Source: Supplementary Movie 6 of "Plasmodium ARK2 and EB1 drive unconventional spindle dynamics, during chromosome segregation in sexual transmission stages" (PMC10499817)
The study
The authors tag proteins in the rodent malaria parasite Plasmodium berghei and image live cells to learn where ARK2 is and what it does in the sexual stages. An activated male gametocyte replicates its genome three times within minutes, without dividing its nucleus, while building flagellar axonemes in the cytoplasm.

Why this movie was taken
To compare ARK2 with a basal body and axoneme marker in the same living cell. The parasite comes from a genetic cross and carries ARK2-GFP (green) and kinesin-8B-mCherry (red, basal bodies and axonemes); DNA is stained with Hoechst (blue). Single merged panel, one gametocyte, no drug treatment, filmed about 2 to 3 min after activation. Stills from it are shown at 5 s intervals; the movie's own frame interval is not stated. No clock or scale bar in the frames. The authors note that GFP/RFP photobleaches after 2 to 3 min of filming.

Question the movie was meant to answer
Where is ARK2 relative to kinesin-8B and the DNA, and how do the two signals change over time?

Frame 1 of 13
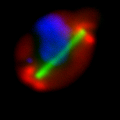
This activated male gametocyte is racing from one genome to eight in roughly ten minutes, with its nuclear envelope intact. Other work shows that spindles form inside the nucleus, while basal bodies assemble in the cytoplasm and template axonemes for eight flagellated gametes. At the first division each spindle pole is coupled across the envelope to a tetrad of four basal bodies, later shared out until each of eight poles has one (PMC8789139). ARK2-GFP and kinesin-8B-mCherry therefore test whether this kinase belongs to the nuclear or the cytoplasmic side of that machinery.

The cell already has an extended spindle, presumably that of the first division: ARK2 forms one continuous rod, brighter at both ends than at its middle, running along the edge of the main Hoechst-stained DNA mass and past it at both ends. Kinesin-8B lies just beyond and beside the rod's ends as two main bright patches per pole, so basal bodies are already at opposite sides of the nucleus; each patch probably holds more than one. The slight overlap at one pole may be blur between neighbouring structures. Diffuse kinesin-8B fills the cytoplasm but is weak around the DNA and much of the rod, fitting an intact nucleus. No long axonemes are evident yet. The main DNA mass is not visibly split, though this cannot reveal how much has replicated; a tiny separate Hoechst spot beside one pole is probably organelle DNA, a guess.

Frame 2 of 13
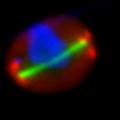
The spindle appears to be elongating within the intact nucleus, driving its poles farther apart: the ARK2 rod is about 15% longer from tip to tip. The cell has also turned, so some of this gain could come from the rod lying flatter in the focal plane. Sliding and growth of interpolar microtubules would explain real elongation, but ARK2 marks only where the kinase sits, not the force.

The paired kinesin-8B patches travel with the ARK2 tips and remain just outside them, one patch at the lower-ARK2 pole still clearly separate from the rod. That supports a mechanical link across the nuclear envelope, with ARK2 on the spindle side and basal bodies on the cytoplasmic side. ARK2 is weaker along the middle of the rod than near its ends, which could be an early shift toward the poles, though the rod remains continuous. The DNA stays a single mass beside the spindle, so pole separation is not yet matched by visible genome separation.

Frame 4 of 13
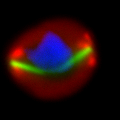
The spindle keeps elongating, but its poles have almost reached opposite ends of the cell, so further growth now goes into bending. The distance between the ARK2 tips rises a little under 10% and then levels off, while the rod bows into an arc about 15% longer than before, cradling the DNA. Continued microtubule sliding or polymerisation between poles held at the cell periphery would probably buckle it this way. Alternatively, the spindle may be following the curve of the nuclear envelope, or turning may have exposed a bend already there. ARK2 spindles in other cells of this study also bow around the DNA as they lengthen, so this cell's turning is unlikely to be the whole explanation.

ARK2 is now faint at the middle of the arc, about a quarter as bright as the polar arms against nearly half before, strengthening the case for redistribution toward the poles; uniform bleaching would not thin the centre selectively. A kinesin-8B patch lies on either side of each tip, which would fit a tetrad of basal bodies starting to part into two pairs, although single basal bodies are not resolved. The DNA remains one main mass; the lobe now pointing toward one pole appears where the small, previously separate Hoechst spot meets or overlaps it.

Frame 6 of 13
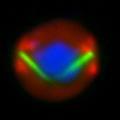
The spindle folds more sharply around the DNA instead of lengthening further. The ARK2 tips come about 10% closer together while the contour between them hardly changes, and the angle between the two arms narrows from about 130° to 100°. The arms stay straight, as expected of stiff microtubule bundles, and the bend falls where ARK2 is faintest, so the midzone is probably the thinnest, most flexible part. The cell also rounds up, so inward movement of the periphery could bring the poles together without continued spindle growth; turning could contribute.

At both poles, the kinesin-8B patches flanking the ARK2 tip move farther apart, by about 40% at one pole and 20% at the other. This is probably the basal body tetrad separating into two groups ahead of the next spindle, as kinesin-8B foci do at 2–4 min in other work (PMC6696982), although rotation could expose a wider gap. Each tip still has a single ARK2 bundle, so no second-round spindles are visible. Kinesin-8B remains largely separate from ARK2, and the main DNA is still one mass. The faint Hoechst spot beside one patch is the small body that lay beside this pole from the start, and probably organelle DNA rather than a lobe of the genome.

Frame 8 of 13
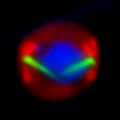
The first spindle seems to be resolving into two half-spindles, with ARK2 concentrating toward the poles. The arms now look almost separate, but a faint ARK2 link still joins them at the bend, at somewhat under a fifth of the polar brightness and little weaker than before; a darker background in the display makes it look like a clean gap. The spindle has therefore thinned at its middle rather than visibly broken. The arms swing back from about 100° to 125° while their tips move about 5% closer, so a fixed-length spindle is not simply unfolding; the ARK2 contour is shortening, by roughly 13%. The earlier folding was therefore temporary. Interpolar microtubules may be disassembling or only losing ARK2, and tilting could add to the shortening.

ARK2 is now brightest in slightly swollen tips, falling off more steeply along the arms. The arm lying over the DNA remains the wider of the two, as it was before, perhaps because its microtubules are splayed or lie out of focus. The kinesin-8B patches keep separating, by about a quarter at each pole, and the similar gain at both poles over successive intervals favours basal body separation over rotation alone. One patch now shows two strands, possibly resolving basal bodies or early axonemes. No second-round spindle has appeared between them, and the DNA remains one main mass.

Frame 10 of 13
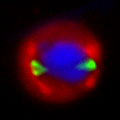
The first spindle is being dismantled as one pole divides, probably beginning the second round of mitosis with no visible genome separation. The two ARK2 arms first fade toward their inner ends while a thread still links them, then retract into short wedges, each losing about half its length. The half-spindle microtubules are probably depolymerising toward the poles, though loss of ARK2 from surviving microtubules would look similar, and a darker display may hide faint remnants. In another cell of this study the kinetochore marker NDC80 withdraws to both poles along with ARK2 while the Hoechst mass stays whole, so kinetochores may be separating here too, unseen.

At one pole, the ARK2 tip broadens and then resolves into two foci, with the remnant tapering toward the DNA. These are probably daughter spindle poles, aligned roughly across the old spindle axis. The opposite tip stays single: it may lag, or its split may point along the line of sight.

Kinesin-8B patches separate by about another 45% beside the splitting pole but only 10–20% at the other. Their separation thus precedes visible ARK2 splitting, supporting the idea that basal bodies part ahead of the next spindle. One patch stretches into a streak, perhaps a basal body growing an early axoneme. The DNA remains one main mass.

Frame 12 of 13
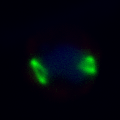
The gametocyte now appears to be building two second-round spindles at opposite sides of one undivided nucleus. At the pole that split first, the ARK2 foci move apart steadily to about twice their earlier separation, still linked by ARK2, so they look like the ends of a short new spindle. Two strands join them around a dimmer centre: the outer one is probably interpolar microtubules, while the inner one, bowed toward the DNA, may be microtubules or kinetochore-linked bundles left from the old half-spindle.

The opposite pole broadens and then resolves into two foci, spaced much as the first pair were at frame 10, which supports a lag over a split hidden along the line of sight.

Kinesin-8B brightens into a distinct patch just outside the leading spindle, near its newly advancing pole, perhaps basal bodies travelling with that pole or an axoneme coming into focus. Kinesin-8B and Hoechst then dim together in one step, an imaging or display change rather than loss of either structure: the patches remain faintly in place around both new spindles, and the DNA is still one main mass. Along the cell margin, the streak from the leading pole and a patch from the other pole extend toward each other, closing their gap by roughly 40%. These are probably growing axonemes, or basal bodies being carried around the nucleus.

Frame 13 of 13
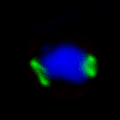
The two second-round spindles persist and lengthen slightly on opposite flanks of a nucleus whose DNA is still one main mass. The later one appears to be catching up: its ARK2 foci move apart by roughly 15–20%, against less than a tenth for the leading spindle, a change close to the limit of what one frame can show. Both lie across the old spindle axis, so the first-round poles have each given rise to a new spindle.

In the leading spindle, the inner ARK2 strand weakens against the outer rod, most clearly near one end, but a substantial part still lies along the DNA edge. That tilts toward the inner strand being a disappearing half-spindle remnant, though surviving kinetochore-linked bundles remain possible. The other spindle keeps a broad inner face against the DNA, perhaps an earlier stage of the same change.

Hoechst's return confirms that its dimming was not DNA loss. Kinesin-8B stays dim, probably through bleaching as well as display scaling, but it has not gone: patches still lie outside both new spindles, including one close beside the leading spindle, and the two along the cell margin have drawn a little closer together. Across the movie, ARK2 tracks successive nuclear spindles, while kinesin-8B stays on their cytoplasmic side, near the poles and then also along the cell margin.

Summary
An activated male gametocyte builds spindles inside an intact nucleus while basal bodies stay in the cytoplasm, coupled to the spindle poles across the envelope. The movie begins about 2 to 3 min after activation; without a clock, only frame order is certain. In frames 1–4 an ARK2-marked spindle, presumably of the first division, lengthens until its poles near opposite ends of the cell, then bows around the DNA as ARK2 thins at its middle. It folds further by frame 6. By frame 8 ARK2 lies in two arms joined only by a faint link, still present at frame 9, and by frame 10 the arms have shrunk by about half to polar wedges, probably through microtubule depolymerisation. One pole resolves into two foci at frame 10; the other follows by frame 12. Each pair moves apart as a short second-round spindle, with only slight further lengthening at frame 13. Kinesin-8B patches flank the poles and separate before ARK2 splits, probably as each basal body tetrad parts into two groups. Hoechst shows one main DNA mass throughout, plus a small separate spot. In other work, chromatin condenses only at the end of the third mitosis (PMC8789139), so an undivided mass does not rule out kinetochore separation.

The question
ARK2 lies along the spindle beside the DNA and then concentrates at its poles; kinesin-8B lies just outside and beside those poles, with only slight overlap (frames 1, 4, 8). ARK2 then retracts, splits and marks two new spindles (frames 10–13), while kinesin-8B patches move apart, one becomes a streak (frame 10), and patches from opposite poles approach each other along the cell margin (frames 11–13). The movie answers clearly that the two proteins mark adjacent but different structures, and how ARK2 changes during this spindle transition. It answers the later part only partly: kinesin-8B is dim in frames 12–13, though its patches can still be found outside the new spindles, and no mature axonemes or third round appear. Localisation alone does not show what ARK2 does.

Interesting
1. The two poles of one nucleus split at different times (frames 10–13). Local pole maturation may set the timing rather than a nucleus-wide switch. I am fairly confident of the lag here, but not that it is general; in another cell of this study, two second-round spindles also break one after the other. Volumetric imaging of many cells with a pole marker would test it.

2. Kinesin-8B patches separate before ARK2 foci do (frames 4–10). Basal body separation might help split the poles, or both might follow one upstream signal. The order is moderately secure; causation is a guess. Tracking basal body and nuclear pole markers in three dimensions, with basal body separation blocked, would test it.

3. The spindle folds where ARK2 is weakest, then partly straightens while shortening (frames 4–8). The midzone may be a flexible weak point under compression, or rotation may exaggerate the bend. Confidence is low to moderate, although spindles in other cells of this study also bow before they break. Volumetric tubulin imaging with laser cutting of the midzone would distinguish load, curvature and ARK2 loss without microtubule loss.

